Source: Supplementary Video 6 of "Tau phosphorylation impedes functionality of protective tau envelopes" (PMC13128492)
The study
The authors use purified proteins and cells to ask how phosphorylation of tau, a microtubule-associated protein, affects tau "envelopes", cohesive layers of cooperatively bound tau on microtubules.

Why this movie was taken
It is the control for a matching movie with active kinase. There are no cells. Taxol-stabilized microtubules from pig brain tubulin are fixed to a coverslip and seen without label by interference reflection microscopy (black). Human tau made in bacteria (low phosphorylation), with a green fluorescent tag (GFP in the caption, mNeonGreen in the methods), is shown in cyan by TIRF. Tau at 10 nM was first incubated on the microtubules for about 5 min, then removed from solution by flushing in buffer with Cdk5/p35 kinase deactivated by heat (95 °C, 10 min). Single panel, room temperature. The printed clock (min:s) runs from -00:40 to 44:20, about 10 s per frame judging from the frame count; zero is presumably the flush. Scale bar 5 µm.

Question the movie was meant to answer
Does the tau signal on microtubules change after free tau is removed in the presence of inactive kinase, and if so where along the microtubule and how fast?

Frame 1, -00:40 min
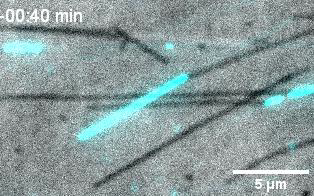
Tau, a disordered neuronal protein, binds along microtubules, which here are taxol-stabilized and fixed to glass so that only tau should change. In other reconstitution work tau binds in two ways: single molecules diffuse on the lattice and exchange within seconds, while cooperatively bound molecules form dense, sharply bounded envelopes that turn over slowly and gain or lose tau mainly at their edges. Cdk5/p35 can phosphorylate tau and might weaken this cohesion. The flush will remove free tau together with supplying heat-killed kinase, so any later loss should report unbinding without phosphorylation.

At this pre-flush moment, tau is still in solution and has already assembled what look like envelopes. Tau forms one stretch of about 8 µm, a shorter one of nearly 3 µm, and two neighbouring segments separated by a narrow gap, all with abrupt ends; only faint tau lies in line beyond the long stretch, as expected for sparse binding. The tau and microtubule images appear offset by about 3 µm: with that shift, the long stretch would cover one end of the long diagonal microtubule and the short one would sit on the horizontal microtubule. Overlaid positions therefore cannot be taken literally. Whether these assemblies are still growing cannot be told from one frame.

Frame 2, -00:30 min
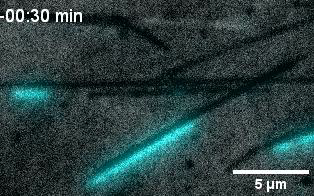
The tau assemblies hold their layout over these 10 s, which lie before the clock's zero. The long stretch remains about 8 µm, the short one just under 3 µm, and the neighbouring pair is still distinct, so no boundary has clearly advanced or retreated. Tau and microtubule images both jump, by different amounts, which is realignment of the two images rather than tau moving along the lattice. The softer, dimmer tau signal comes with a darker, defocused field and cannot be read as unbinding. Such a jump could mean that the chamber is already being handled for the buffer exchange, so whether 10 nM tau is still in solution is uncertain.

The better overlay supports the earlier matching: tau covers one end of the long diagonal microtubule and a short part of the horizontal one, while the paired segments lie on the curved microtubule. Tau leaves the remaining lattice nearly bare, as expected if, at 10 nM, starting a cooperative patch is rare but bound neighbours stabilize one another. Sparse tau outside the patches is now too faint to judge.

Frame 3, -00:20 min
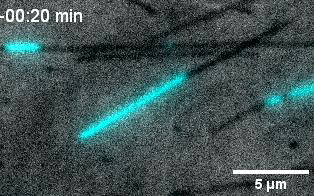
The tau assemblies persist, with no net growth or loss resolved over these 10 s. The long envelope stays about 8 µm and its boundary against the bare diagonal microtubule remains abrupt. The apparent brightening and slightly more compact ends come with recovered focus, so they do not show tau recruitment. The stray tau spots that dotted the glass at -00:40 are no longer visible, so free tau may already be thinning out, although focus is still imperfect.

The two images now register closely, confirming which microtubules carry tau. The long envelope covers the lattice up to one end of the diagonal microtubule, and the short one sits on the horizontal microtubule. On the curved microtubule, a roughly 1 µm patch is separated by a narrow gap from a longer segment running out of view, with bare lattice on its other side. The gap may mark two patches that started independently and have not merged.

Tau also keeps a faint spot on the horizontal microtubule near where another meets it, in the same place relative to the envelopes as 10 s ago. This could be a small bound cluster, too dim to call an envelope.

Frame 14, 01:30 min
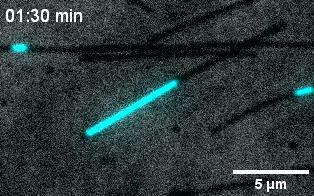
With free tau washed out, the envelopes now disassemble from their ends, even though the kinase is dead. The short envelope and the small patch already shrink between -00:10 and 00:00, both in good focus, so free tau was probably falling before the clock's zero. Over the next 90 s the long envelope shortens from about 8 to 7 µm and the short one from about 2.3 to 1.3 µm. Both retreat from both ends at roughly 0.7 µm/min, and the segment on the curved microtubule draws back slightly at its visible edge. Similar losses despite a more than threefold difference in length point to unbinding limited by the boundaries, where tau has fewer neighbours. Photobleaching would instead dim the whole stretch.

The small neighbouring patch shrinks from about 1.2 µm, dims and is gone by 00:30, probably because so little of its tau is interior. The faint spot had already vanished by zero. Vacated lattice stays visible on the horizontal and curved microtubules, so tau is leaving rather than tubulin depolymerizing. This erosion is therefore a baseline that needs no active Cdk5. The interiors show no gaps, though saturated signal could hide modest thinning.

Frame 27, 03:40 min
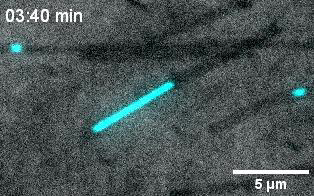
Tau continues to leave from envelope boundaries, but more slowly. The long envelope shortens by about 0.85 µm, from 7 to 6.1-6.3 µm, over 130 s, roughly 0.4 µm/min against about 0.7 µm/min just after the flush, possibly because an early, more weakly held edge population has gone. No gap opens in its interior, still fitting loss limited by edges.

The edges are not equivalent. The long envelope retreats nearly 0.6 µm at the microtubule tip, baring a lattice stub, but only about 0.3 µm on its other side. The horizontal-microtubule envelope loses tau almost only at the edge facing the long bare lattice and is now about 1 µm or less. On the curved microtubule, the out-of-view edge recedes into the field while the near edge barely moves, leaving about 1 µm. This refines the earlier picture of loss from both ends. Microtubule polarity or local lattice differences could cause it, but polarity is unmarked and small drift could contribute. The fainter microtubules at 03:40 reflect defocus, not depolymerization.

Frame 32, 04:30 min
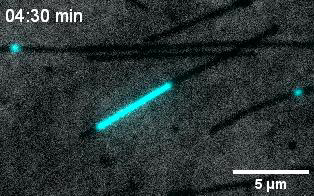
Tau keeps unbinding from the envelope boundaries, and the two small envelopes are now close to exhaustion. Each has become a dimming, near-resolution-limited spot. At this size brightness tells more than length, so the fading probably reports the last few bound molecules leaving. Recovered focus should sharpen these spots, which makes real loss of tau the better reading.

The long envelope shortens by about 0.3-0.4 µm in 50 s, to roughly 5.8 µm, without an interior gap. That is about 0.4 µm/min, so the earlier slowing does not clearly continue, although blur at 03:40 makes the rate uncertain. Most of the loss is again at the edge facing the microtubule tip, while the opposite edge moves back only about 0.1 µm. This persistent bias strengthens the case for inequivalent edges, though not for any particular cause.

The refocused microtubules still extend past the retreating tau, including about 1 µm of bare lattice at the diagonal microtubule's tip and lattice on both sides of the curved microtubule's remnant. Tau is therefore leaving intact microtubules.

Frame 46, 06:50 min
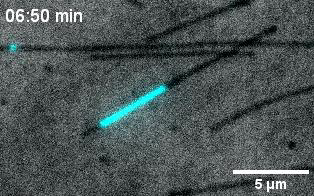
Edge-limited unbinding has now exhausted one small envelope: tau on the curved microtubule keeps fading and is gone by 06:30, leaving its lattice bare. The remnant on the horizontal microtubule still holds tau but is dimmer. The long envelope stays bright with no interior gap, so bleaching alone is an unlikely explanation for the small envelopes' disappearance, although saturation would hide modest bleaching or thinning.

The long envelope shortens from about 5.8 to 5.1 µm in 140 s, or 0.3 µm/min. This is about half the early post-flush rate, consistent with its edges now holding tau more stably, though intermediate rates were noisy. Both edges contribute about equally, but differently: the tip-facing edge retreats about 0.3 µm by 05:40 and then stands still, while the opposite edge withdraws at a steady pace throughout. This weakens my earlier case for a persistent tip-side bias; retreat may instead be intermittent at each edge.

Tau does not visibly reappear on vacated lattice, so released molecules are probably too dilute to start or extend an envelope.

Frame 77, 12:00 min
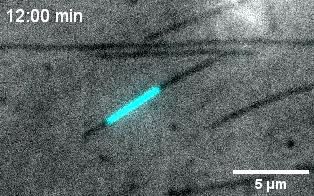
Tau unbinding is now slower at the long envelope, while the last small envelope has emptied. The remnant on the horizontal microtubule is barely visible at 07:40 and gone by 08:10, leaving bare lattice. The long envelope shortens from about 5.1 to 4.3 µm in 310 s, roughly 0.15 µm/min, half the previous average and spread over the whole interval. Its two edges retreat almost equally, about 0.4 µm each, further weakening the case for a fixed tip-side bias. The slowing could reflect tightly held tau or a more favourable lattice in the core. The interior stays continuous, although saturation could hide thinning.

The microtubules are not all intact. Between 07:00 and 07:10 the diagonal microtubule abruptly loses more than 3 µm of tau-free lattice at its far end, everything beyond the short microtubule it crosses. Such a jump within one frame interval suggests breakage or detachment from the glass rather than gradual depolymerization. Another 1-1.5 µm then fades and returns, falling short of the short microtubule at 08:10 and meeting it again by 08:30, as a loosely held end moving to and from the glass would. The envelope lies well away, and lattice remains visible beyond both its edges, so its shortening still reports tau unbinding.

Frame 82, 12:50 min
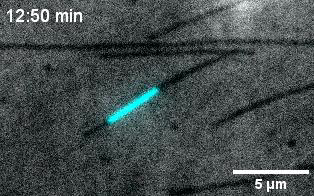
Tau still unbinds slowly from the remaining envelope, at both edges. The tip-facing edge holds until about 12:30, then retreats roughly 0.1 µm by 12:40, while the opposite edge creeps back by nearly 0.2 µm over the interval. Shifts this small are near the resolution limit, so the implied rate of 0.25-0.3 µm/min, somewhat above the recent average, is uncertain. The boundary nevertheless continues to erode without active kinase, and these moves do not revive the case for a fixed tip-side bias. Tau stays continuous in the interior, and none visibly rebinds the vacated lattice.

Away from the envelope, the far part of the diagonal microtubule changes again. By 12:40 its visible end reaches nearly 1 µm further and meets the short microtubule beside it. Taxol-stabilized lattice without added tubulin should not grow this way, so the loosely held end has probably moved closer to the glass once more.

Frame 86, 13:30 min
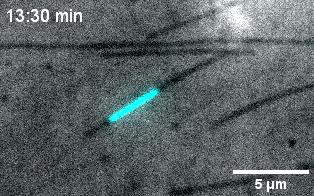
Tau unbinding from the remaining envelope is too slow to resolve over these 40 s. The envelope shortens by at most about 0.1 µm and both edges stay almost where they were, with its slight tilt more likely reflecting drift or focus than tau moving along the lattice. At the recent average of roughly 0.15 µm/min, only about 0.1 µm of loss would be expected, so this interval fits either continued slow erosion or a brief pause at the edges. The interior stays continuous, and tau does not visibly rebind the bare lattice on either side, as expected with little free tau to replace what leaves.

The diagonal microtubule's far end still reaches the short microtubule beside it, with contrast that rises and falls between frames. This fits a loosely held end moving slightly toward and away from the glass, although the uneven background nearby also fluctuates. No sustained lattice loss or regrowth is visible.

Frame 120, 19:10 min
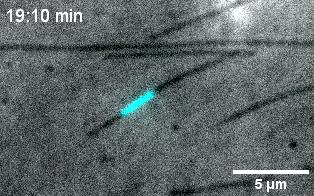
Tau keeps unbinding from the edges of the last envelope, which shortens from about 4.1 to 2.8 µm in 340 s. That is roughly 0.23 µm/min, faster than the 0.15 µm/min of recent intervals, so my suggestion that a tightly held core was slowing the loss is weakened. Loss is somewhat quicker up to about 16:20 than afterwards, but defocus near 17:20 makes the change of pace uncertain. Either way, the edges erode at a variable rate rather than settling steadily.

After allowing for small drift, the edge facing the microtubule tip retreats about 0.9 µm and the opposite edge about 0.4 µm. The tip-side bias is therefore back. Inequivalent edges remain possible, perhaps from microtubule polarity or local lattice state, but so does intermittent retreat.

Tau stays continuous and bright in the interior, and the tip-side lattice it vacates, now over 2 µm long, persists without visible rebinding. The diagonal microtubule's far part bends slightly more, as expected of a loosely held segment.

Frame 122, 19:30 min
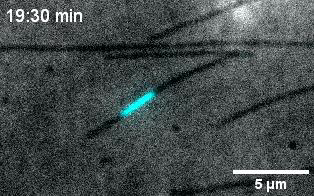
Tau unbinding from the last envelope is not resolved over these 20 s. It still covers about 2.7-2.8 µm, with both edges in place on the diagonal microtubule. At the recent average of about 0.23 µm/min, a loss of less than 0.1 µm would be expected, so this interval cannot distinguish continued slow erosion from a pause. The envelope looks slightly narrower, but a microtubule's width is far below optical resolution, so this reflects focus or display rather than tau thinning around the lattice. Tau remains continuous in the interior and does not visibly reoccupy the vacated lattice on either side.

The diagonal microtubule's far segment shows stronger contrast by 19:30 where it meets the short microtubule. The loosely held end has possibly settled closer to the glass, but the whole field darkens at the same time, so the change in contrast is weak evidence for movement and does not show lattice growth.

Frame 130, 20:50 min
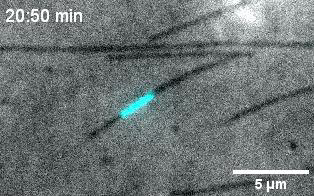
Tau unbinding from the last envelope has slowed to little or nothing over these 80 s. The envelope still covers about 2.6-2.7 µm, and neither edge retreats beyond the small back-and-forth drift. At the recent 0.23 µm/min, about 0.3 µm should have been lost, so this interval, unlike the previous 20 s, favours a real pause. Slight blur by 20:50 could hide about 0.1 µm of loss, so very slow erosion remains possible. Boundary tau may be held temporarily by favourable lattice or neighbour contacts, making retreat episodic, but one pause cannot show that an edge has become permanently stable. The interior stays continuous, and tau does not visibly return to the vacated lattice.

The bare lattice persists on both sides of the envelope. The diagonal microtubule's far end still meets the short microtubule, but its stronger contrast at 19:30 fades as the whole field brightens, so my suggestion that it had settled closer to the glass is not supported.

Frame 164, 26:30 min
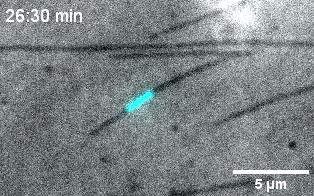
Tau resumes unbinding from the last envelope, but slowly and almost entirely at the edge facing the microtubule tip. The envelope shortens gradually from about 2.65 to 2.2-2.3 µm over 340 s, roughly 0.08 µm/min, or about a third of the 0.23 µm/min seen before 19:10. At that pace only about 0.1 µm would go in 80 s, so the "real pause" I favoured at 20:50 may just have been the start of this slower erosion.

After allowing for slight drift, the opposite edge is essentially fixed. This adds support for inequivalent edges, through polarity or local lattice state, although each edge has held still before. Tau remains continuous in the interior, though saturation could hide thinning, and none visibly rebinds the vacated lattice.

Bare lattice still flanks both edges, but the diagonal microtubule's tip has itself receded by about 0.2 µm, and by more than 0.5 µm since the flush, through slow end depolymerization or lifting. Its far end still meets the short microtubule at 23:00, fades intermittently between about 24:00 and 25:30, then faintly reaches it again. This fits a loosely held end changing height better than depolymerization and regrowth.

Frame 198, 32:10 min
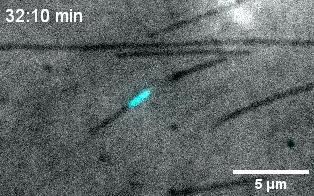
Tau keeps unbinding slowly from the last envelope, which shortens from about 2.3 to 1.8 µm over 340 s. That is roughly 0.09 µm/min, close to the previous pace. Allowing for drift, the tip-facing edge retreats about 0.35 µm and the opposite edge about 0.2 µm, so a tip-side bias persists, though weaker. The dimmer envelope ends at 32:10 could mean lost tau, poorer focus or tau moving away from the glass.

The new event is in the diagonal microtubule. Bare lattice beside the non-tip edge weakens from about 30:50, nearly darkens again at 31:30, then leaves a gap of about 1.3 µm by 32:10, crossed only by a faint bright trace. The far segment now ends in a dense knob, perhaps lattice tilting down to the glass or folded, while its other end reaches further toward the short microtubule. A gap that opens, nearly closes and reopens fits lattice rising off the glass better than a clean break, since cut lattice should not rejoin. Re-expansion could drive such buckling, because tau envelopes compact the lattice in other work (PMC13714281), but strain from flow or the loose end would do as well. From now on, loss at the non-tip edge can no longer be assumed to leave intact lattice behind.

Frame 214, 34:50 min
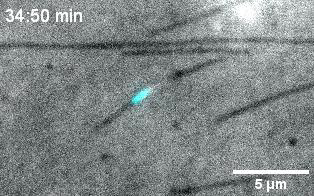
The last envelope shrinks in a jump rather than steadily: its visible length falls from about 1.8 to 1.45 µm, most of it between 32:20 and 32:50, and then hardly changes until 34:50. After allowing for drift, both edges draw in by roughly 0.2 µm, so neither side dominates. Some of this loss is probably not unbinding, because it coincides with the lattice rising from the glass.

From about 32:40-33:00, a clear bright streak extends from the non-tip edge toward the knob. In interference reflection, a microtubule raised roughly 100 nm turns from dark to bright, and tau carried up with it would dim in TIRF. The microtubule signal beneath the tau loses its dark contrast at the non-tip side too, and tau there dims while the tip-side part stays brighter, as expected if that half of the envelope has been lifted. This strengthens the case for raised lattice across the gap. A break with a raised free end remains possible, since no lattice is visible between the streak and the persistent knob. Tau in the interior stays continuous, and none visibly rebinds the tip-side lattice.

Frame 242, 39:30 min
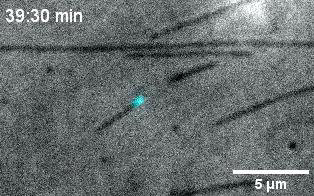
The last envelope loses tau in a late burst, shrinking from about 1.45 to 1.0 µm over 280 s. It holds nearly steady until about 37:30, then most of the loss follows in 2 min. After correcting for drift, the tip-facing edge is essentially fixed and nearly all the retreat is at the opposite edge. This argues further against a fixed tip-side bias.

Tau may not be leaving well-attached lattice here. The bright streak of raised lattice weakens from about 36:40 without being replaced by clearly dark lattice, whereas the tip-side lattice stays visible. As the streak weakens, tau on the raised half briefly brightens, as it would if that stretch dipped back toward the glass, so some tau had been lifted rather than lost. That tau then goes after 37:30, through unbinding, renewed lifting or both.

The knob stays in place, but the far segment shortens by about 0.5 µm at the end near the short microtubule and withdraws from it; the microtubule's tip recedes slightly too. Slow depolymerization of both tau-free ends or gradual lifting would fit, and nothing here shows the segment drifting free, so a raised connection to the envelope remains plausible.

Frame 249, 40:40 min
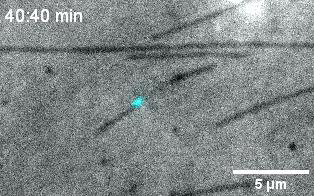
The last envelope loses little or no resolvable tau over these 70 s. It still covers about 0.9-1.0 µm on the diagonal microtubule, with similar brightness and both edges roughly in place. At the recent average of about 0.1 µm/min, only about 0.1 µm should have gone, so slow erosion or a pause both fit. Tau does not visibly rebind the tip-side lattice.

The microtubule changes more. At 39:40-39:50, dark lattice reappears from the knob almost up to the envelope, and it stays visible, though fainter and uneven, at 40:40. Without added tubulin this should not be growth; raised lattice has probably settled back toward the glass, so the microtubule was most likely connected all along, although a short weak stretch beside the envelope keeps this from being certain. The returning lattice includes much of what tau covered a few minutes earlier, yet carries no visible tau. That favours real unbinding from the raised stretch over tau simply being held out of view.

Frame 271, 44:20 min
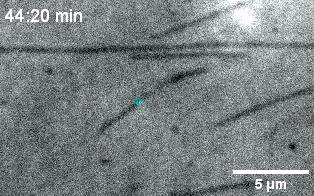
Tau in the last envelope is now approaching exhaustion, 44 min after the flush and without active kinase. The remnant shrinks from about 0.9-1 µm to 0.6 µm, near the resolution limit, and dims, most clearly between 42:30 and 43:10, while the surrounding microtubules stay visible. This repeats the final phase of the small envelopes, where fading probably reports the last bound molecules leaving, although accumulated bleaching may contribute. Some tau still remains at 44:20.

The microtubule gap closes: dark lattice reaches from the knob toward the envelope by 41:20, and a nearly continuous path is visible from about 42:30. With no free tubulin, this strengthens the case for a connected microtubule settling back onto the glass. The returned lattice carries no visible tau, favouring unbinding over lifting as the cause of the recent edge loss.

Both free ends of this microtubule keep receding. The far end withdraws gradually by about 0.5-0.6 µm while the knob stays put, and the tip by 0.1-0.2 µm, through either slow end depolymerization or renewed lifting.

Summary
Tau binds cooperatively to taxol-stabilized microtubules, forming dense, sharply bounded envelopes. At the start (-00:40 to -00:20), tau holds one envelope of about 8 µm, a short one of roughly 2.5 µm, and neighbouring patches on a curved microtubule, leaving most lattice bare. Once free tau is removed, bound tau leaves mainly from the edges, while envelope interiors stay continuous. Erosion already shows in the last 10 s before the clock's zero. The smallest patch is gone by 00:30, the curved microtubule's envelope by 06:30 and the horizontal microtubule's by 08:10. The long envelope shortens to about 5.8 µm at 04:30, 4.1 µm at 13:30, 1.8 µm at 32:10 and a fading 0.6 µm remnant at 44:20. Its loss slows unevenly, from about 0.7 to under 0.1 µm/min by 32:10, then proceeds in bursts. The remnant lies near the original middle, so both edges contributed substantially. No tau visibly rebinds vacated lattice. The diagonal microtubule abruptly loses over 3 µm of bare far end at 07:10, and later partly lifts (about 31-39 min), resettles and shortens, complicating some late edge measurements.

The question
The movie answers clearly for these envelopes: tau does leave without active kinase, from the boundaries inward, averaging about 0.16 µm/min at the long envelope over 44 min. The series 04:30, 13:30, 32:10 and 44:20 shows this best, with bare lattice appearing at the tip-facing edge. In the matching active-kinase removal movie (Supplementary Video 5), gaps open inside the envelopes within half a minute and only traces of tau remain by about 3 min; here no interior gap opens at any time. Interior fragmentation and fast loss are therefore what active kinase appears to add, though this compares one movie of each. Saturated signal could hide interior thinning, final dimming may include bleaching, and lattice lifting blurs the non-tip edge after about 31 min. Effects of flow or buffer are not excluded.

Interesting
First, loss seems to depend on time or place more than length. The short envelope lost about 0.65 µm/min from 2.3 µm just after the flush; the long one lost only about 0.09 µm/min at similar length near 30 min. Both slowed after about 01:30, which hints at time. Tau contacts might mature, or the central lattice might hold tau better. Moderately sure of the difference, unsure of the cause; vary envelope age before flushing, then re-form envelopes on the same microtubules.

Second, edges retreat in uneven episodes: the non-tip edge of the long envelope barely moves from about 16 to 30 min while the tip-facing edge keeps eroding, and this reverses after 37 min. This could reflect local lattice defects or randomness rather than polarity. Fairly sure of the episodes, unsure of the cause; test with polarity-marked microtubules and unsaturated imaging.

Third, tau-free ends shorten slowly despite taxol. One end of the short microtubule beneath the horizontal one recedes about 3 µm between 04:30 and 44:20, its other end far less; the diagonal microtubule's tip recedes about 1.3 µm after tau bares it. Depolymerization is likely, lifting possible. The buckling of the same microtubule might also follow tau loss, because envelopes compact the lattice in other work (PMC13714281) and it could re-expand. Fairly sure of the shortening, only guessing on buckling; compare labelled, polarity-marked microtubules with taxol maintained, with and without tau.

